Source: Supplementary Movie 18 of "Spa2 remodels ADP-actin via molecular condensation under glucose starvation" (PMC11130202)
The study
The authors ask how the actin network of budding yeast is reorganised when cells run short of energy, and what Spa2, a scaffold protein of the polarisome, does to actin in different nucleotide states. They use live yeast and purified proteins.

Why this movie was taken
It is a cell-free test with actin monomers carrying ATP. TIRF microscopy films 0.5 µM ATP-actin (10% labelled with Oregon Green 488, 0.5% with biotin; the labelled actin is from rabbit muscle) polymerising on a coated coverslip. Grey-white signal is actin; Spa2 is not shown in a separate channel. Four panels, left to right: ATP-actin alone, then with 5 µM Spa2(1-281) (label "+Spa2-281", the disordered N-terminal region), Spa2(1-535) ("+Spa2-535") or Spa2(281-535) ("+Spa2-281-535"). The printed clock runs from 0 to 60 min, with 41 frames about 90 s apart. Scale bar listed as 2 µm.

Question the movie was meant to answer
Does any of the Spa2 fragments change how filaments form from ATP-actin, or how they are arranged, over an hour compared with actin alone?

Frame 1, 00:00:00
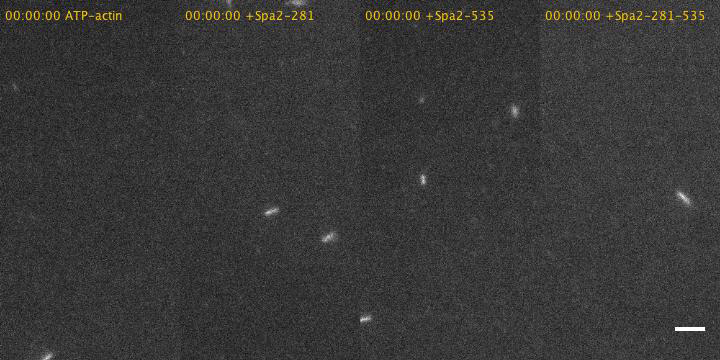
Each panel holds purified actin monomers loaded with ATP and ready to assemble. Assembly normally begins slowly, because actin dimers and trimers fall apart easily. Once a nucleus survives, subunits add mainly at its barbed end, and ATP is hydrolysed within the filament as it ages. At 0.5 µM, ATP-actin is only modestly above its known barbed-end critical concentration (roughly 0.1 µM under typical conditions), so spontaneous nuclei should be rare but survivors should elongate. TIRF shows labelled actin near the coverslip, where sparse biotinylated subunits probably tether filaments. In yeast, Spa2 is a scaffold that gathers the formin Bni1 and other polarisome proteins; here its fragments are tested directly on actin. They could promote nucleation (more filaments), alter elongation (different lengths) or crosslink filaments (brighter, aligned bundles).

Assembly has just begun. Monomers still dominate, and each panel holds only from one to a few filaments or seeds, the clearest about 1 µm long, such as the lone rod with Spa2(281-535). Published barbed-end constants predict about 0.6–0.7 µm/min at this concentration [PMC4375888], so such a rod is at least one and a half minutes old and nucleation probably preceded clock zero. The Spa2(1-281) and Spa2(1-535) fields hold slightly more than actin alone, but such small counts cannot separate nucleation from chance landing. No panel shows bundling.

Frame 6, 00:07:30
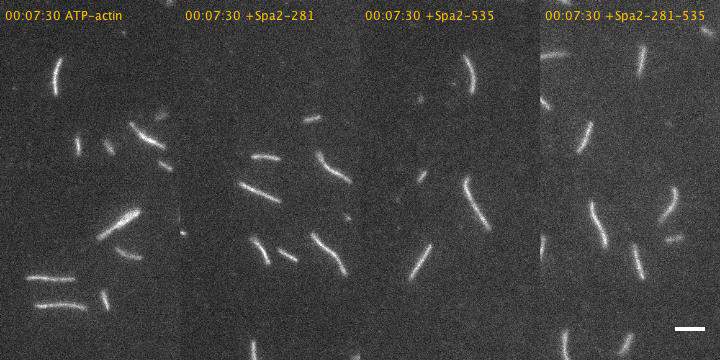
Actin has moved past its slow start in every panel: nuclei survive and filaments elongate by adding ATP-actin at their ends, mainly the barbed one. From one to a few seeds each, the fields now hold about ten filaments with actin alone, eight or nine with Spa2(1-281), about ten with Spa2(281-535), and only four or five with Spa2(1-535). The longest filaments reach 3–4 µm in every condition, so no fragment clearly speeds elongation. The lower Spa2(1-535) count could reflect fewer nuclei or poorer surface capture.

Many filaments shift and rotate between frames, so tethering is loose, and landing as well as nucleation changes the counts. With Spa2(281-535), a filament of roughly 4–5 µm by 3 minutes appeared too early for growth alone, so it probably annealed end to end or drifted in; by 7:30 it is no longer intact there. Filaments overlap or lie close in actin alone too, so nothing yet shows Spa2-dependent bundling.

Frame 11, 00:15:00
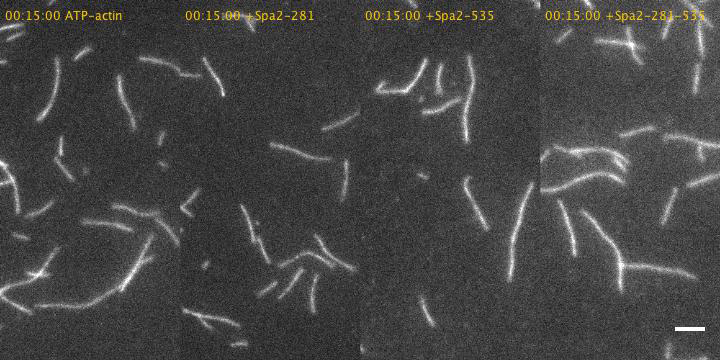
Actin is now in steady elongation in every panel, by barbed-end addition with filaments also arriving from solution. A filament with actin alone lengthens gradually from about 2.4 to 4.4 µm, and one with Spa2(1-535) from about 2.6 to 5.8 µm. At 0.3–0.4 µm/min, below the rate expected from published constants, a 1 µm filament represents about three minutes of growth. Another Spa2(1-535) filament stays near 4 µm throughout, perhaps because its growing end is blocked; a filament with actin alone likewise holds near 3.8 µm until 10:30, so such stalls need no Spa2. The 6 µm Spa2(1-535) filament appears between 12:00 and 13:30, so it probably landed preformed.

Roughly 20 filaments now occupy the actin-alone and Spa2(281-535) fields, fewer the Spa2(1-281) field, and only seven or eight the Spa2(1-535) field, again reflecting either nucleation or capture. The Y-shaped contacts are probably overlaps or loose contacts, since no branching factor was added. A thick segment with Spa2(281-535) at 13:30 does not persist, and actin alone forms similar clusters, so stable crosslinking remains unsupported.

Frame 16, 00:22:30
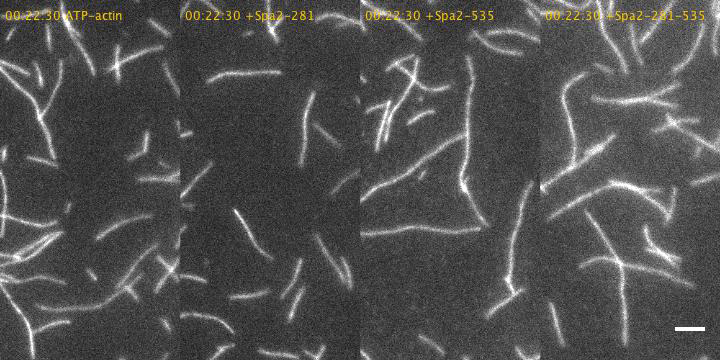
Actin is still elongating in every panel, and the filaments now show their polarity. With Spa2(1-535), a filament keeps its upper end fixed while its lower, presumably barbed, end advances from about 5.8 to nearly 9 µm until it meets the neighbour that still is not growing. They now look continuous, through contact or annealing. Comparable tips with Spa2(281-535) gain about 0.4–0.5 µm/min, so elongation is not obviously altered.

A third Spa2(1-535) filament grew to about 8 µm by 19:30, then was shorter by 2–3 µm at 21:00 with a fragment of about that length nearby, suggesting breakage.

With Spa2(281-535), the Y became an X as its side filament extended past the contact, which supports overlap over branching. One corner contact with Spa2(1-535) has lasted from 16:30, perhaps a crosslink or neighbouring tethers. Thickened overlaps with Spa2(281-535) are recent, and actin alone has similar clusters. Spa2(1-281) filaments remain mostly under 5 µm and sparse, while the Spa2(1-535) field has filled to similar numbers, weakening the case for suppressed nucleation.

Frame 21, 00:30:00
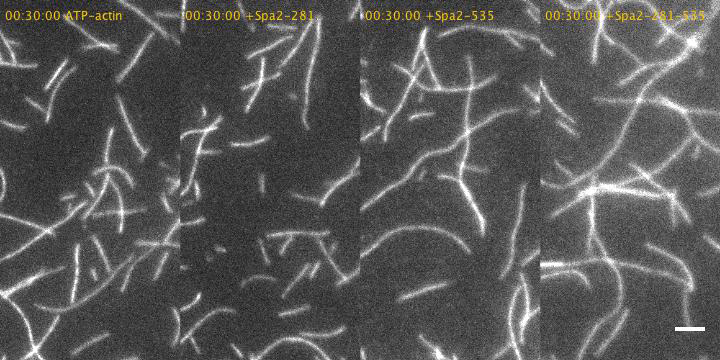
Actin keeps elongating and gathering at the surface. With Spa2(1-535), some of the earlier contacts now come apart. The corner contact opens at 25:30, touches again at 27:00 and is open at 30:00, so it was probably not a stable crosslink. The lower junction forks briefly at 28:30 and is bright again at 30:00, which favours two filaments lying side by side over the annealing I suggested. The oblique filament that ended against the long upright one now crosses it by about 4 µm. Most of that appeared between 25:30 and 27:00, too fast for tip growth alone, so it probably also slid or annealed.

Spa2(1-281) filaments are more numerous but mostly short, though one near 7 µm shows that long growth is possible. With Spa2(281-535), filaments are longer and more entangled, and one spans more than 10 µm. A thick segment there persists from 25:30 while changing shape. This is the best hint of bundling so far, but chance overlap is likely in so dense a field. Actin alone also fills with crossings, but they rearrange quickly.

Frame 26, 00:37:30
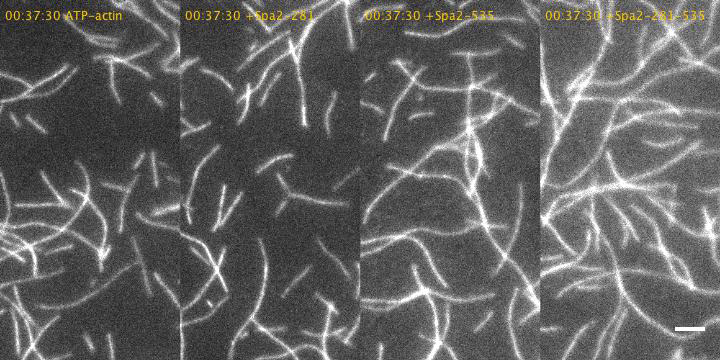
Actin with the two fragments that contain residues 281–535 now joins into connected networks: about 60–70% of the visible filament forms one connected piece, against a third with actin alone and a fifth with Spa2(1-281). With Spa2(281-535) the cause is at least partly quantity, since visible filament length by 36:00 is about a third above actin alone and the diffuse background rises, probably from polymer just above the surface. With Spa2(1-535) the excess is under a fifth, so its longer filaments, which meet more neighbours, may explain the connections. Filament binding, better capture, more nucleation or annealing could all contribute, and one field each cannot decide.

Convergence itself is not peculiar to residues 281–535. With Spa2(1-281), a fan of filaments gathers toward the upper edge from about 30:00, is drawn into a thick stretch at 33:00 and splays again by 36:00, while actin alone crowds into crossings in its lower field.

With Spa2(1-535), the long upright filament's lower tip gains about 1.4 µm by 33:00, close to the earlier growth rate. Its line then reaches about 4–5 µm further by 36:00, too fast for tip addition, so it probably annealed or overlapped a neighbour. Filaments near its middle lie alongside it but splay into a loop by 37:30.

The thick Spa2(281-535) segment repeatedly splays and regathers, which suggests weak, reversible association or overlap rather than a tight bundle.

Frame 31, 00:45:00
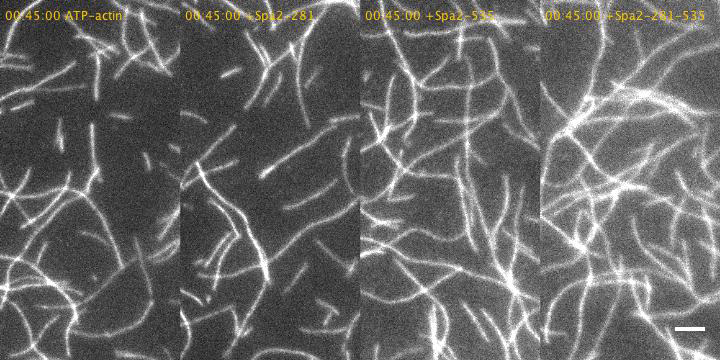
Actin with Spa2(1-535) now shows side-by-side association that is clearly reversible. Filaments beside the long upright one close their loop by 39:00, shift along one another, draw into a single bright line at 43:30, then splay into near-parallel strands by 45:00. Nearby, two upright filaments converge at their lower ends. This could be weak, short-lived linking, or filaments brought together by tethers and crowding.

With Spa2(281-535), filaments gather into a thick, many-stranded arch in the upper field between 40:30 and 45:00, while the earlier central band loosens. It is the thickest gathering so far, but in the densest field.

Spa2(1-281) shows that such contacts do not need residues 281–535. Its filaments are no longer mostly short, with lines over 10 µm, one appearing abruptly between 42:00 and 43:30, so landing or annealing probably contributed. Two long filaments there lie side by side at 43:30 and run together by 45:00 into a bright stretch several micrometres long, at a junction present since 40:30. In actin alone, several near-parallel strands fan from one point at 43:30, though no band is as thick as the arch.

Length and side-by-side contact therefore both distinguish the conditions poorly. Filament density does better: by 45:00 the two fragments containing residues 281–535 hold roughly 35–45% more visible filament than actin alone.

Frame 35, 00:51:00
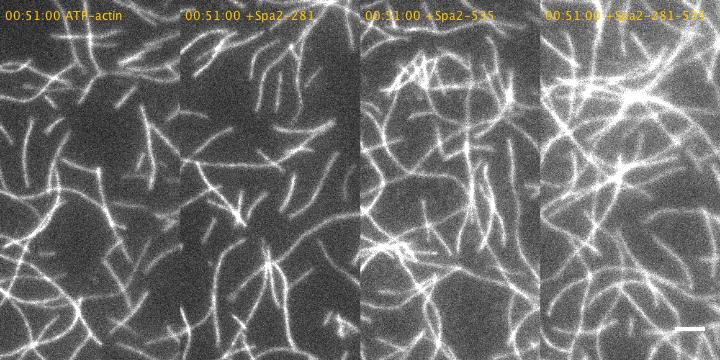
Actin now converges on star-like foci in several fields, and these foci tend to stay where they form while the filaments running through them change. With Spa2(281-535), the thick arch breaks into shorter heavy segments by 46:30, so it was not a stable bundle. Its filaments then converge on a node that brightens by 51:00. A second node, at the place the central band has occupied since about 25:30, keeps its position to within about half a micrometre from 46:30 to 51:00 while its spokes change direction. Such immobility fits a surface anchor, probably biotin tethers, with filaments joining and leaving. The haze between filaments also rises, probably from polymer above the surface.

With Spa2(1-535), a compact aster appears at 48:00 and loosens into a tangle by 51:00, when another tangle forms in the upper field. The upright strands nearby still merge and splay.

Spa2(1-281) keeps the junction it has held since 40:30, with filaments fanning from it by 49:30. In actin alone, one crossing in the lower field has stayed in place since 30:00, and several strands now merge along a curve beside it, though less densely than with residues 281–535. A lasting focus therefore needs no Spa2 activity; heavier foci with residues 281–535 could reflect weak crosslinking or simply more filament to gather.

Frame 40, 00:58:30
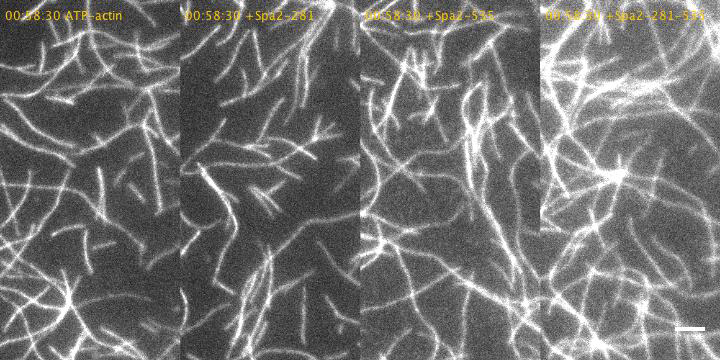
Actin continues to rearrange more than it visibly grows, and the fragments containing residues 281–535 still hold the densest networks. With Spa2(1-535), the upper tangle sharpens into a compact comb at 52:30 and loosens by 54:00. The upright strands draw into a thick bundle at 57:00, then open into a loop by 58:30 while remaining gathered further down, again suggesting contacts that let go easily. With Spa2(281-535), the upper node disperses within 90 seconds and a broad, many-stranded band gathers there by 57:00. The lower node still holds its place as its spokes shift, so the junction outlives any one arrangement of filaments.

Actin alone now makes a dense focus of its own: by 54:00 the strands in its lower field converge on a point that persists to 58:30. Spa2(1-281) filaments also lie side by side by 58:30, below their long-lived junction. Foci and parallel strands alone therefore do not prove crosslinking, since tethering and crowding can produce them. Gathering is thicker and more extensive with residues 281–535, but those fields also hold more filament and more haze, so a specific filament-linking activity is not established.

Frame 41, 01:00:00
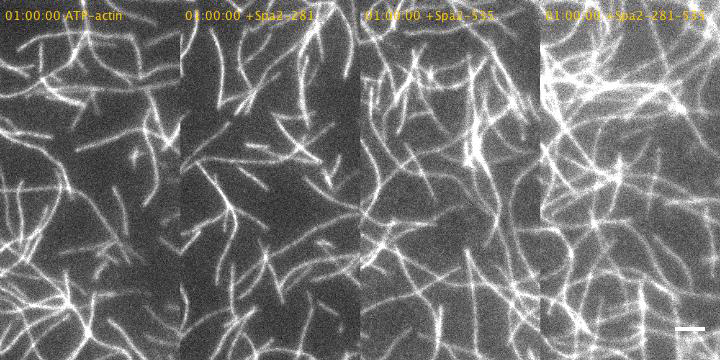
Actin ends the hour as loose, restless networks in every panel, and the side-by-side contacts let go again within 90 seconds. With Spa2(1-535), the strands of the open loop close into a short bright clump, while the thick gathering below them thins and spreads. With Spa2(1-281), the parallel filaments seen at 58:30 fan apart from a remaining junction. With Spa2(281-535), the upper band stays dense and the long-lived node holds, though less compactly. Actin alone also keeps its focus, so a lasting node needs no Spa2.

Over the hour, no fragment clearly changes ATP-actin elongation or produces stable, tight bundles. Spa2(281-535) has the densest network and strongest haze. Its lead in visible filament over actin alone has shrunk from about a third at 36:00 to under a fifth, though crossings hide some filament in dense fields. The haze is not just a by-product of filaments on the glass: it was already stronger with Spa2(281-535) at 45:00, when that field held about as much visible filament as actin alone does now. That fits more polymer or looser filaments above the surface. Spa2(1-535) ends only modestly beyond actin alone, so an activity shared through residues 281–535 is unproven. Replicate fields, filament counts and the same test on ADP-actin would be needed to settle this and any nucleotide dependence.

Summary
Purified ATP-actin nucleates slowly, then elongates mainly at barbed ends while its older subunits hydrolyse ATP. At clock zero, each panel held at most a few short seeds. By 15:00, the actin-alone and Spa2(281-535) fields each held roughly 20 filaments, with fewer in the other two. Measurable tips grew about 0.3–0.5 µm/min, without an obvious fragment effect. Larger jumps in length, such as those with Spa2(1-535) at 25:30–27:00 and 33:00–36:00, probably reflect landing, sliding, overlap or annealing.

By 37:30, filaments formed connected networks with Spa2(281-535) and, less densely, with Spa2(1-535), while actin alone and Spa2(1-281) stayed sparser. Strands with Spa2(1-535) then repeatedly merged and splayed, and thick bands with Spa2(281-535) formed and dispersed. Similar contacts appeared without residues 281–535: with Spa2(1-281), filaments ran together at 33:00 and 45:00. Lasting junctions occurred in actin alone (from 30:00) and with Spa2(1-281) (from 40:30), as well as with Spa2(281-535), where one site gathered filaments from about 25:30. By 60:00, every field was a loose, rearranging network, densest with Spa2(281-535).

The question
For this movie the answer is largely no. All four conditions make filaments over the hour, and no fragment clearly changes their elongation or produces stable, tight bundles; typical filaments look no thicker with a fragment than without. Early counts (00:00–15:00) do not show faster nucleation, and the low Spa2(1-535) count was temporary. Spa2(1-281) ends close to actin alone. Spa2(281-535) has the densest network, thickest bands and strongest haze (37:30, 51:00, 60:00), which may reflect weak filament association, more polymer or better surface capture; its lead in visible filament is under a fifth by 60:00. One field per condition cannot separate a weak effect from variation between fields.

The study's companion movies show what bundling looks like. With 3 µM ADP-actin and the same Spa2 dose (Supplementary Movie 16), Spa2(1-535) gathers filaments into a few thick bundles that last to the end of the hour, Spa2(281-535) gives a dense network without such bundles, and Spa2(1-281) resembles actin alone. With 3 µM ADP-Pi-actin (Supplementary Movie 19), Spa2(1-535) leaves a network much like actin alone. Stable bundling therefore appears to depend on the nucleotide actin carries and to need both parts of Spa2(1-535). The ATP test used six times less actin, but the ADP-Pi test did not.

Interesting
1. Filaments assembled from ATP-actin should be mostly ADP within minutes, since phosphate leaves with a half-time near 100 s [PMC3181223], yet Spa2(1-535) never bundles them here. Filament age alone may therefore not be enough; Spa2 might act on ADP-monomers during assembly, or bundling might need more filament. Low confidence. Test Spa2(1-535) added to preformed, fully aged filaments at 3 µM, with either ATP- or ADP-monomers present.

2. Haze increases most with Spa2(281-535), and stays stronger when visible filament length is matched to actin alone. Filaments may be held together above the surface as well as on it. Moderate confidence in the haze, low in its cause. Compare confocal stacks with TIRF, and measure total polymer by pelleting or pyrene fluorescence, with low-speed spins for bundles.

3. Contacts between filaments are short-lived, yet junctions stay put for 20–30 minutes as their spokes move, including with actin alone. Fixed positions in several fields make biotin tethers a plausible source. Moderate confidence in the behaviour, low in the mechanism. Vary biotin and salt, use two-colour filaments to separate crossing from annealing, and measure contact lifetimes with and without each fragment.

